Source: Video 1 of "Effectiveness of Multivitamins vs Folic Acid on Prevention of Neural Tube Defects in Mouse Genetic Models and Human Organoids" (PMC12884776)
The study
The authors grow 3D neuroectoderm organoids from human induced pluripotent stem cells (iPSCs) embedded in Matrigel, using a 6-day induction with changing media. They use these organoids, alongside mouse mutants, to compare folic acid alone with multivitamins/minerals in terms of cell behaviour and neural tube defects.

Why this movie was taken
It is part of the basic description of the organoid model. One organoid is filmed live from induction day 5 to day 6; no drug, mutation or supplement is mentioned for this movie. Green: H2B-EGFP, a histone tag marking nuclei (WTC iPSC line, one tagged allele). Red: SPY555-actin, a live actin dye added for 1 h before imaging. Single panel, spinning disc confocal; the methods give about 5 slices 2.5 µm apart per time point, but how they were combined here is not stated. One frame every 10 min for about 12 h; the printed clock is h:min:s. Scale bar 61 µm.

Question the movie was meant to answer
How do the size, outline and internal organisation of the organoid, and its actin and nuclear signals, behave over this period?

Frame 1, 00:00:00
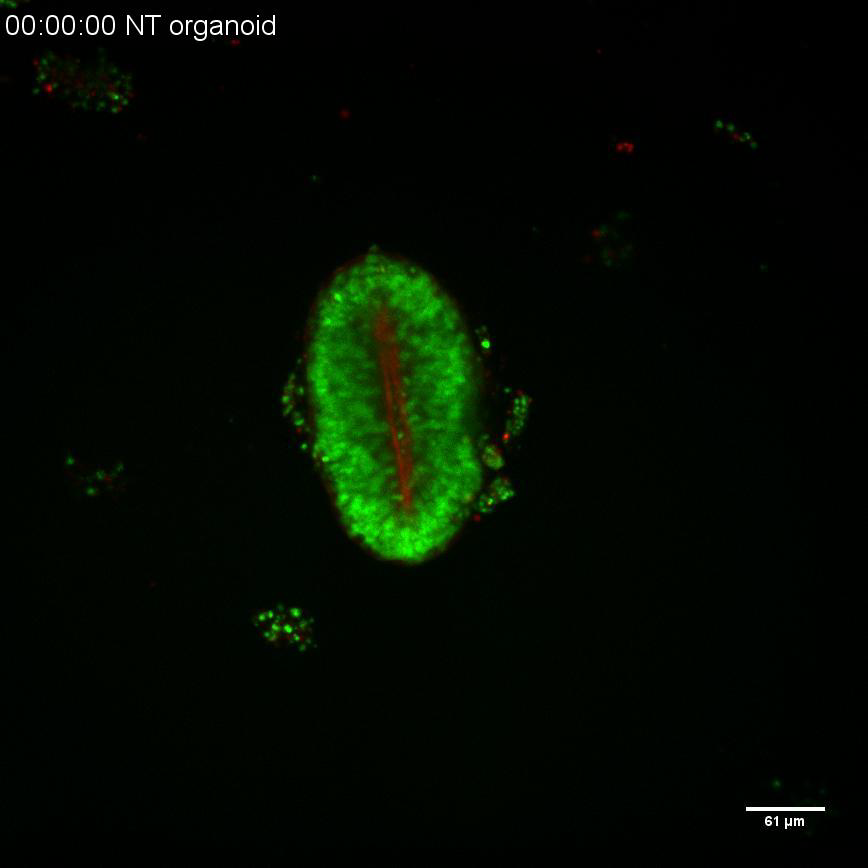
The organoid is a closed tube of human neuroectoderm: a single pseudostratified epithelium, already polarised, wrapped around a narrow lumen. In this kind of tissue, elongated progenitors span the whole wall, with their basal ends on the surrounding matrix and their apical ends joined by an actomyosin belt at the lumen. Their nuclei sit at staggered depths and typically move to the apical side to divide (interkinetic nuclear migration), so growth, mitosis and apical tension together shape the wall.

Here, H2B-EGFP nuclei pack a wall roughly 60 µm thick, many aligned radially, and are densest toward the basal side and at the two poles. SPY555-actin concentrates along the midline as two closely spaced lines, the facing apical surfaces of a slit-like lumen about 150 µm long; a fainter actin rim follows the basal surface. The small spots inside the slit are probably shed cells or debris. The whole organoid is an ellipsoid of about 240 by 135 µm, its lumen lying along the long axis. The fragmented, punctate nuclear clusters around it are probably dying cells that never joined an epithelium.

With no perturbation, the movie asks whether this architecture holds as the tissue grows through day 5–6, and whether the lumen opens, narrows or reshapes.

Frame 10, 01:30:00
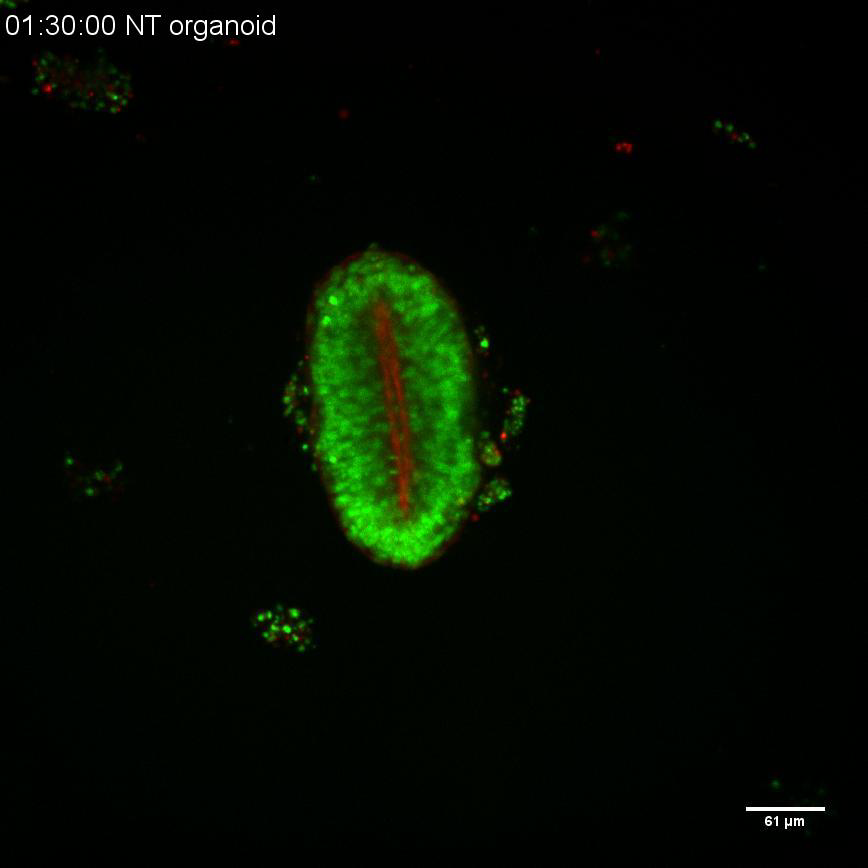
Progenitors are dividing at the apical surface while the tube keeps its architecture and begins to lengthen and narrow. Beside the lower half of the lumen, one cell's condensed H2B-EGFP chromatin lies as a short bar across the wall at 01:20. Ten minutes later two parallel bars sit about 11 µm apart along the lumen wall, which reads as metaphase passing into anaphase. A similar plate stands lower on the same wall at 00:00-00:10 and is gone by 00:20, probably a second mitosis whose separation fell between frames or out of focus. The spindle of the resolved division lies in the plane of the epithelium; in mouse cortical progenitors, cleavage planes are likewise mostly perpendicular to the apical surface (PMC4112548), which tends to leave both daughters attached apically and expand the sheet.

The organoid is roughly 5 µm longer, mainly at its lower pole, and 3-6 µm narrower across its middle, so its sectioned area hardly changes. The slit extends slightly without opening. Oriented division could contribute to the lengthening, but it would not by itself narrow the tube, and a focal shift could mimic part of both. The paired apical actin lines persist, so polarity is holding.

Not every bright spot here is mitotic. One compact body on the midline of the slit stays in place from 00:00 to 01:20 and then dims, which fits a shed fragment better. Compact bright nuclei that persist near the upper basal edge are more likely pyknotic.

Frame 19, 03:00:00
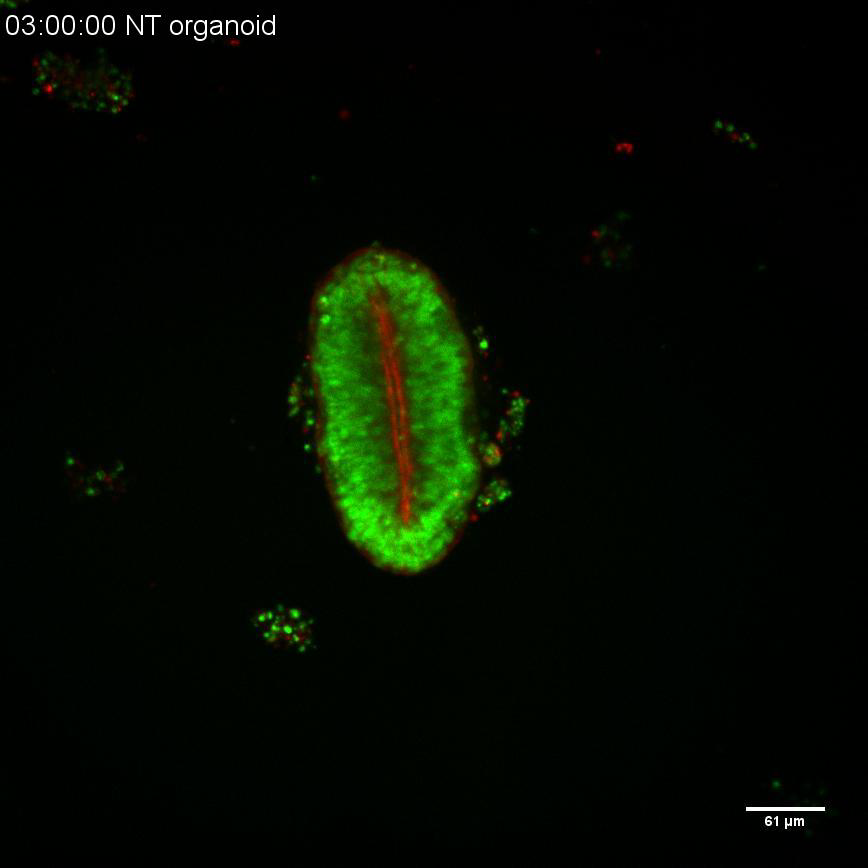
The neural tube is still elongating without opening, and it is narrowing as it does so. The organoid gains about 5 µm in length while its mid-width falls by 3-4 µm and its sectioned area stays the same, so in this plane tissue is being redistributed along the axis rather than added. Each wall becomes a few micrometres thinner. The actin-lined slit grows by roughly 8 µm, mostly at its lower tip, where it advances farther than the pole around it and thins that end cap. Any gain at the upper tip is uncertain because that end was blurred.

Progenitors keep dividing. On the wall opposite the earlier division, one cell shows a metaphase-like plate at the lumen at 01:50 and two chromatin masses about 12 µm apart along the wall at 02:00, a second division in the plane of the sheet. The masses lie closer together at 02:10, and one rounded, probably daughter, nucleus stays beside the lumen to the end of the interval. The first cell's paired bars remain resolvable at 01:40 and are then lost in the crowded wall.

SPY555-actin becomes sharper and stronger at the two facing apical surfaces, but the signal inside the wall rises proportionally more. That pattern fits dye still penetrating the tissue better than selective maturation of the apical actomyosin belt, and it does not show rising tension.

The flank beside the cell clusters flattens into a shallow waist, consistent with the narrowing.

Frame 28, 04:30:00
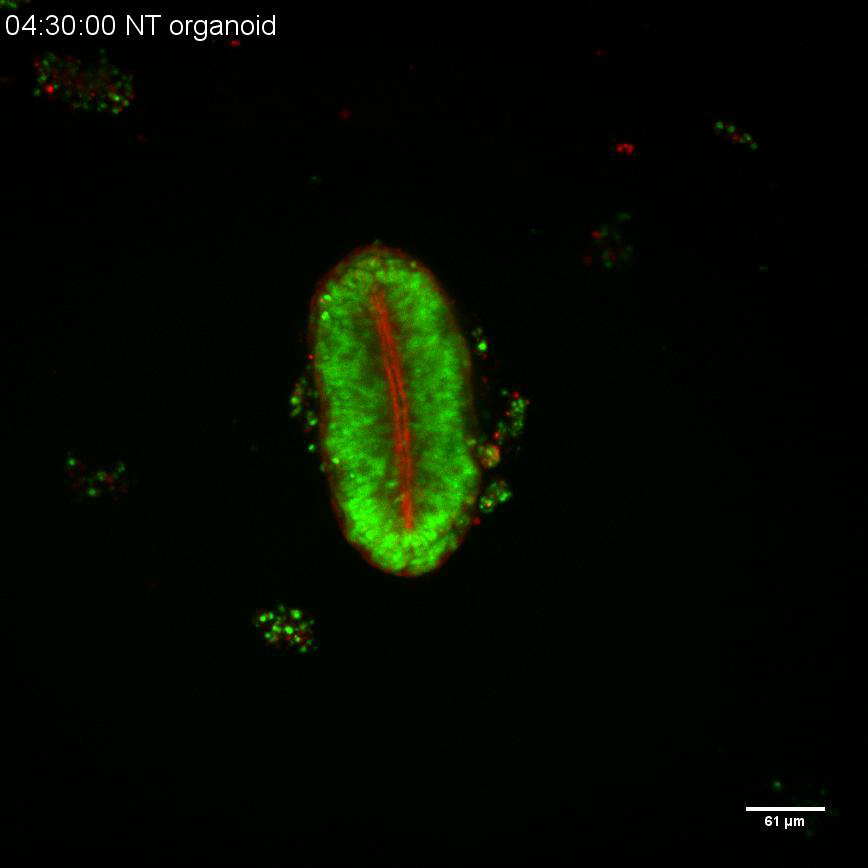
The neural tube keeps its architecture while progenitors cycle, and it is now narrowing more than it lengthens. The organoid gains only about 2 µm in length, but loses about 4 µm in mid-width. The slit-like lumen extends roughly 5 µm at its lower end, where the pole itself moves only about 1 µm, so the lower cap thins; the upper tip is too blurred to measure well. The apical surface is therefore probably still lengthening faster than the outer surface, although each step is close to what I can resolve.

Condensed H2B-EGFP bodies appear briefly beside the lower lumen, first on one wall around 03:40-03:50 and later on the opposite one. There, a nucleus grows compact and bright from 04:10 to 04:30, and just below it a thin oblique plate stands at 04:20-04:30. Their apical position and turnover fit mitoses, the thin plate probably a metaphase, though I see neither cell separate its chromosomes. By contrast, a compact bright spot at the basal edge of one flank, already present at the start of the movie, persists through the interval, which fits a pyknotic nucleus better.

The two apical SPY555-actin lines stay close and parallel, so polarity persists without lumen inflation. The basal actin rim is clearer, but the signal within the wall rises at least as much, so continued dye uptake is the simpler explanation.

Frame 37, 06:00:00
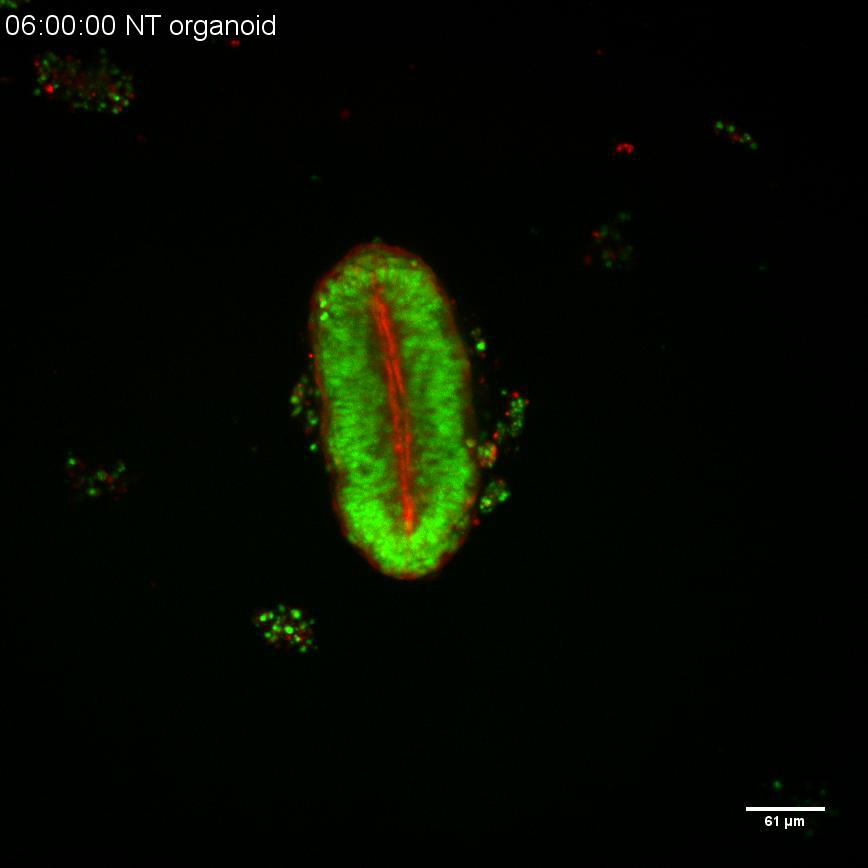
The neural tube is still changing shape slowly. It gains about 2-3 µm in length and loses a similar amount in width, each near my resolution limit, but in the same directions as before. Its overall proportions therefore keep shifting toward a longer, thinner tube, even though elongation is slower than in the first three hours.

SPY555-actin marks the two apical surfaces more strongly, most of all at the lower end of the slit, which advances about 5 µm into its cap. A faint actin-lined extension also appears at the upper tip, reaching farther into that cap; the apical surface may be extending there or a curved end may be coming into focus. The nucleus-poor band beside the lumen looks more distinct, but nuclei have not withdrawn from it: the nuclear signal next to the lumen is unchanged, and the densest layer of nuclei lies slightly closer to the lumen than before. In pseudostratified tissue this band holds the slender apical processes of interphase progenitors. The brighter actin probably makes it stand out.

The condensed chromatin beside the lower lumen is gone within 10 minutes, supporting mitosis. Near the slit's lower tip, condensed chromatin seen around 05:00 forms a short plate at 05:10 and then loses that form, probably another dividing cell, though no anaphase is resolved. By contrast, the paired compact nuclei at the upper basal edge persist throughout, strengthening the pyknotic reading, while the spot on the lower flank dims only by the end, perhaps through degradation or leaving focus.

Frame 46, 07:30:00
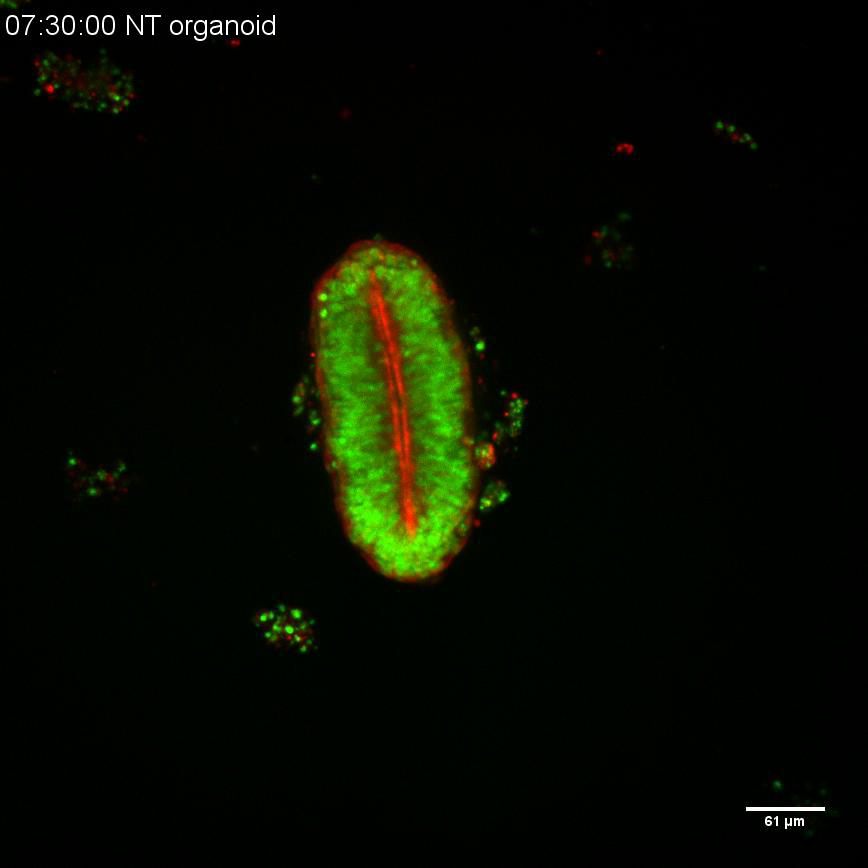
The progenitors are carrying the tube through another step of slow, directional extension, now mainly at the upper pole. It gains about 5 µm in length, and the upper pole advances more than the lower one, the reverse of the early hours. Width barely changes in this interval, so the narrowing that accompanied the earlier lengthening has paused.

The upper tip of the actin-lined slit becomes clearer but does not move measurably further, so the cap ahead of it is not thinning here. The curved end may simply be coming into focus. The facing SPY555-actin lines brighten and separate more cleanly without parting, so apical junctions probably hold while little fluid accumulates; the wall between lumen and basal surface brightens too, as expected of continued dye uptake.

Nuclei along the flanks form radial streaks, as expected of elongated progenitors spanning the wall. No mitotic figure is clear beside the lumen, though this thin optical sample at 10-minute intervals could miss divisions. The lower-flank basal spot brightens again around 06:40 and then dims, so its earlier fading probably reflected focus or movement rather than degradation.

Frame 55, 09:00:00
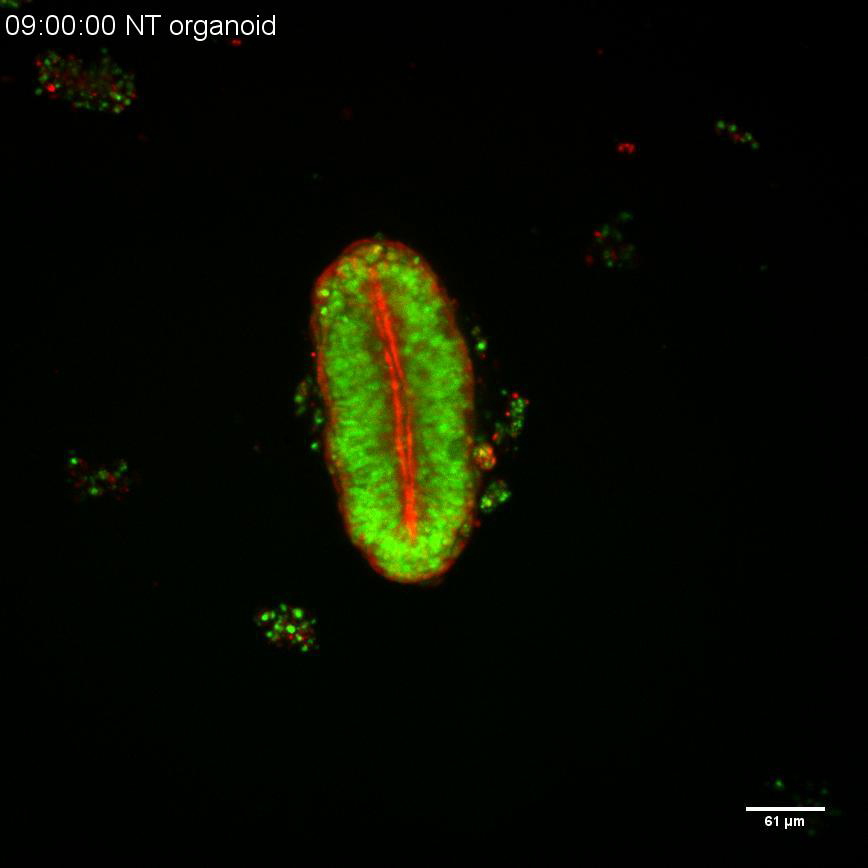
The tube keeps its elongated form while cells at its upper pole change texture. There, H2B-EGFP gives way from a fairly even sheet to separate, rounded nuclei among more SPY555-actin, most clearly from about 08:20. These cells may be rounding, rearranging or beginning to die at the cap. A tilt bringing the curved basal surface into the optical sample would look similar, and nuclear breakdown is not evident. The paired compact nuclei nearby persist, so they do not show that death is spreading.

The organoid gains only about 3 µm in length, at my resolution limit, with no clear widening. Its slit hardly extends, giving no further support to the idea of the apical surface outpacing the outer one. The facing actin lines stay continuous but become slightly uneven midway, perhaps through local apical contraction or altered focus. Apical organisation therefore holds without lumen inflation. I see no unambiguous mitosis, so this interval cannot tie the small growth to division.

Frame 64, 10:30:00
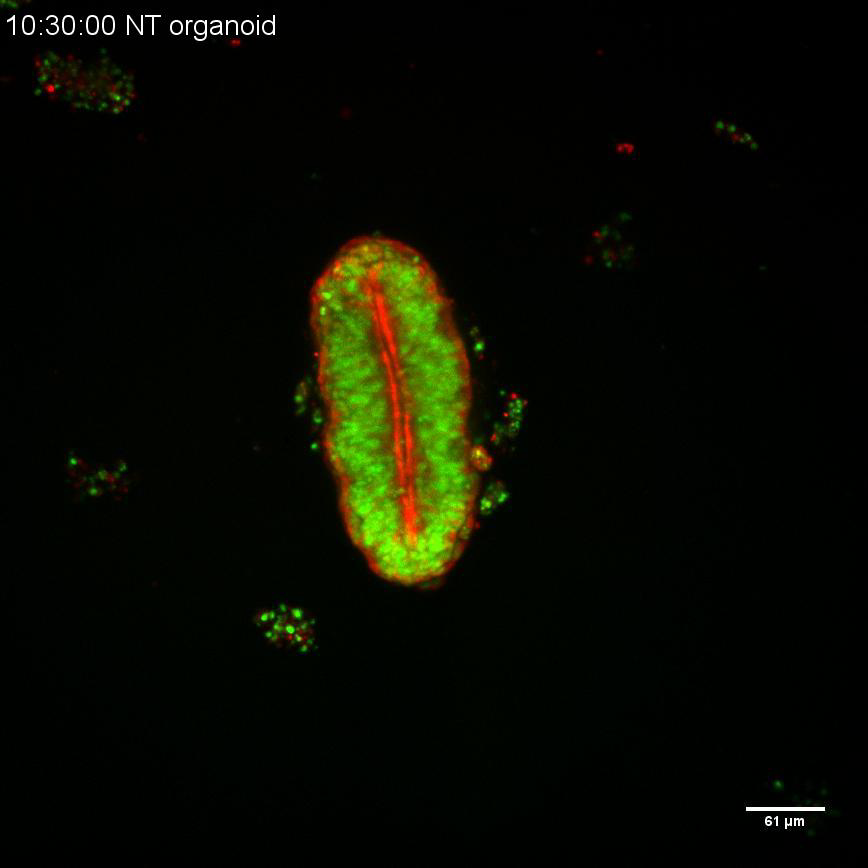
The apical surface reshapes at the upper end of the tube: from about 09:30 the slit's upper tip turns into a short hook, and by 10:20-10:30 this actin-lined end reaches roughly 10 µm or more further into the cap, while the outer pole advances only about 2 µm. Cap progenitors may be shortening or rearranging as the lumen extends, or a lumen end that curves through the optical sample may be coming into view. The lower tip moves only about 2 µm.

The organoid gains 3-4 µm in length and narrows by a similar amount, so thinning has resumed modestly. Its basal outline becomes less smooth, most clearly along the flank opposite the cell clusters, where shallow scallops deepen toward 10:30. Uneven packing of nuclei or local basal actomyosin contraction could produce this. The progenitor nuclei also look more clumped along the flanks and lower pole, with darker radial gaps between groups, so crowding and contour may be linked. The facing SPY555-actin lines stay continuous and close, so there is no sign of inflation.

Small bright spots near the lower lumen around 09:20-10:00 could be mitotic chromatin or shed debris; I cannot stage them. The upper cap keeps its small, separate nuclei and prominent actin without obvious further fragmentation, which argues against rapid death spreading there but does not exclude a tilt.

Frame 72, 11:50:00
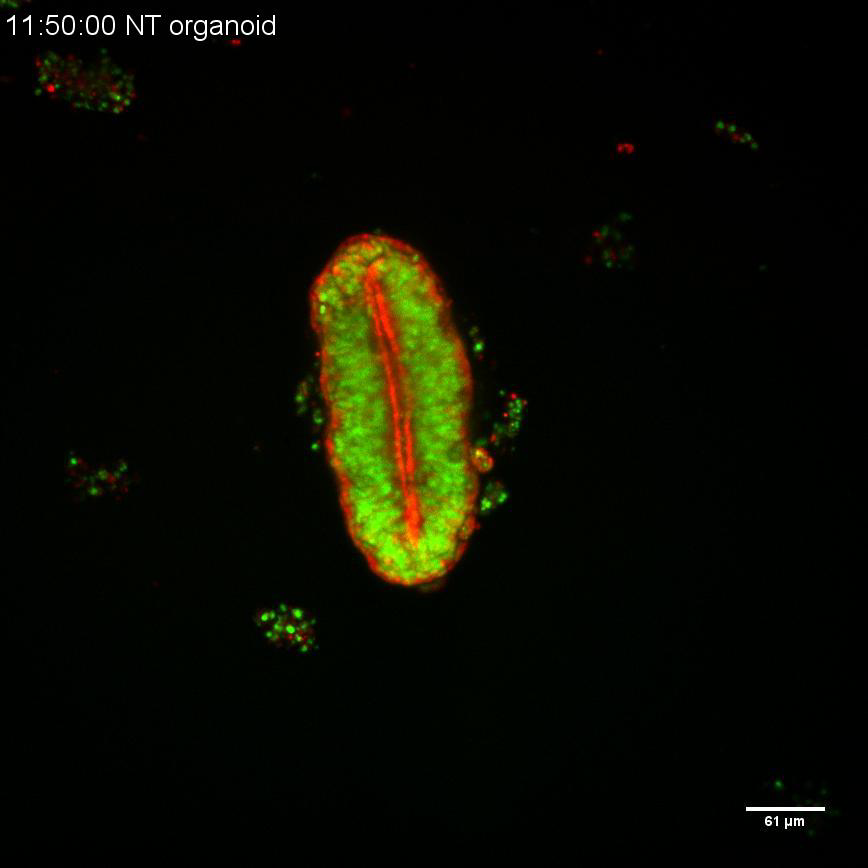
The tube ends the movie with the organisation it began with, a polarised epithelium around a closed slit, but longer and thinner. The hooked upper tip of the slit becomes sharper and brighter and moves only a further 3 µm or so, so its turn into the cap is now held rather than advancing. The cap's separate nuclei become more clearly outlined by SPY555-actin but do not fragment, so rearrangement or tilt fits better than spreading death.

The uneven basal outline persists: a notch remains in the mid-flank and the contour is no smoother than at 10:30, so it is unlikely to be a single-frame focus effect. A small condensed body sits at the apical surface in the lower part of the slit from about 10:40 to 11:40. It lasts longer than the plates that divided earlier, so a shed fragment is at least as likely as a mitosis, and I see no clear division here.

Length changes by only about 3 µm in this interval. Over the whole movie, however, the organoid lengthened from roughly 240 to 270 µm and narrowed from about 129 to 110 µm, with nearly constant sectioned area, while the visible slit lengthened from about 160 to 220 µm. Apical extension therefore probably outpaced outer lengthening, though early blur inflates the difference. The facing apical lines stayed about 6-8 µm apart, so lumen inflation was not part of this remodelling.

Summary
The organoid is a human neural tube-like epithelium. Progenitors span its wall, their SPY555-actin-rich apical surfaces face a slit lumen, and their basal ends rest on matrix. This layout held from 00:00 to 11:50.

The tube narrowed while it lengthened. Length rose steadily from about 240 to 270 µm; mean mid-width fell from about 129 to 112 µm by 06:00, then only to 110 µm. Sectioned area stayed nearly constant, so this plane shows a change of shape rather than net growth. Each wall thinned by about 10 µm. The visible slit lengthened from about 160 to 220 µm, although early blur exaggerates this. The lumen never inflated.

Two progenitors probably went from metaphase to anaphase beside the lumen, at 01:20–01:30 and on the opposite wall at 01:50–02:00, both in the plane of the wall. Further plate-like figures appeared at 00:00, 04:20–04:30 and 05:10. From about 08:20, upper-cap nuclei looked more separate, without spreading fragmentation. Elongation may combine oriented division, cell rearrangement and actomyosin tension, but the movie cannot apportion them.

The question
Partly answered. The organoid elongates throughout and narrows mainly before 06:00; its outline becomes slightly uneven after 09:00. Internal organisation persists: radially packed nuclei surround one closed, actin-lined slit, and the slit's upper tip hooks into the cap from about 09:30. Actin signal rises everywhere from the start. It rises more inside the wall (about six-fold) than at the lumen (about 2.5-fold), where it levels off after 09:00, so continued dye penetration is the simplest reading. H2B-EGFP nuclei remain mostly intact and look more clumped later. Their signal rises by about a quarter to 09:00 and then holds; surrounding debris brightens too, so this need not mean more histone, and there is no sustained bleaching. Volume, cell number, division rate and tension remain unresolved, because this is one organoid, sampled thinly at 10-minute intervals. Nor does the movie compare supplements.

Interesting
1. *Narrowing with lengthening at constant area.* Cells may intercalate, as in the neural plate, where planar polarity and Rho-kinase drive convergent extension (PMC4365487). Clusters touching the mid-flanks move roughly 6–9 µm inward, while distant ones shift by about 2–3 µm at most, supporting real narrowing. The shape change is fairly certain, its cause is not; rotation or a shifting focal plane could contribute. Test: full-depth imaging with sparse membrane labels, tracking neighbour exchange with and without ROCK or planar-polarity inhibition.

2. *Nuclei fill toward the lumen as the wall thins.* The densest nuclear layer moves from nearly 50 to about 30 µm from the lumen midline, more than the roughly 10 µm of wall thinning. In simulations, interkinetic nuclear movement crowds nuclei apically and expands the apical domain at the expense of cell height (PMC6957215), which would also fit the lengthening slit. Low to moderate confidence, since a change of depth could reveal more nuclei. Test: track single nuclei at 3-minute intervals in full volumes, with and without cell-cycle arrest.

3. *End caps thin as the slit advances.* The upper cap falls from about 40 to 15–20 µm, the lower from about 37 to 29 µm. Cap progenitors may shorten or rearrange as apical surface extends. Low to moderate confidence, since the slit ends were blurred early. Test: volumetric imaging of ZO-1 and membranes, with cleaved caspase-3 staining to exclude death.

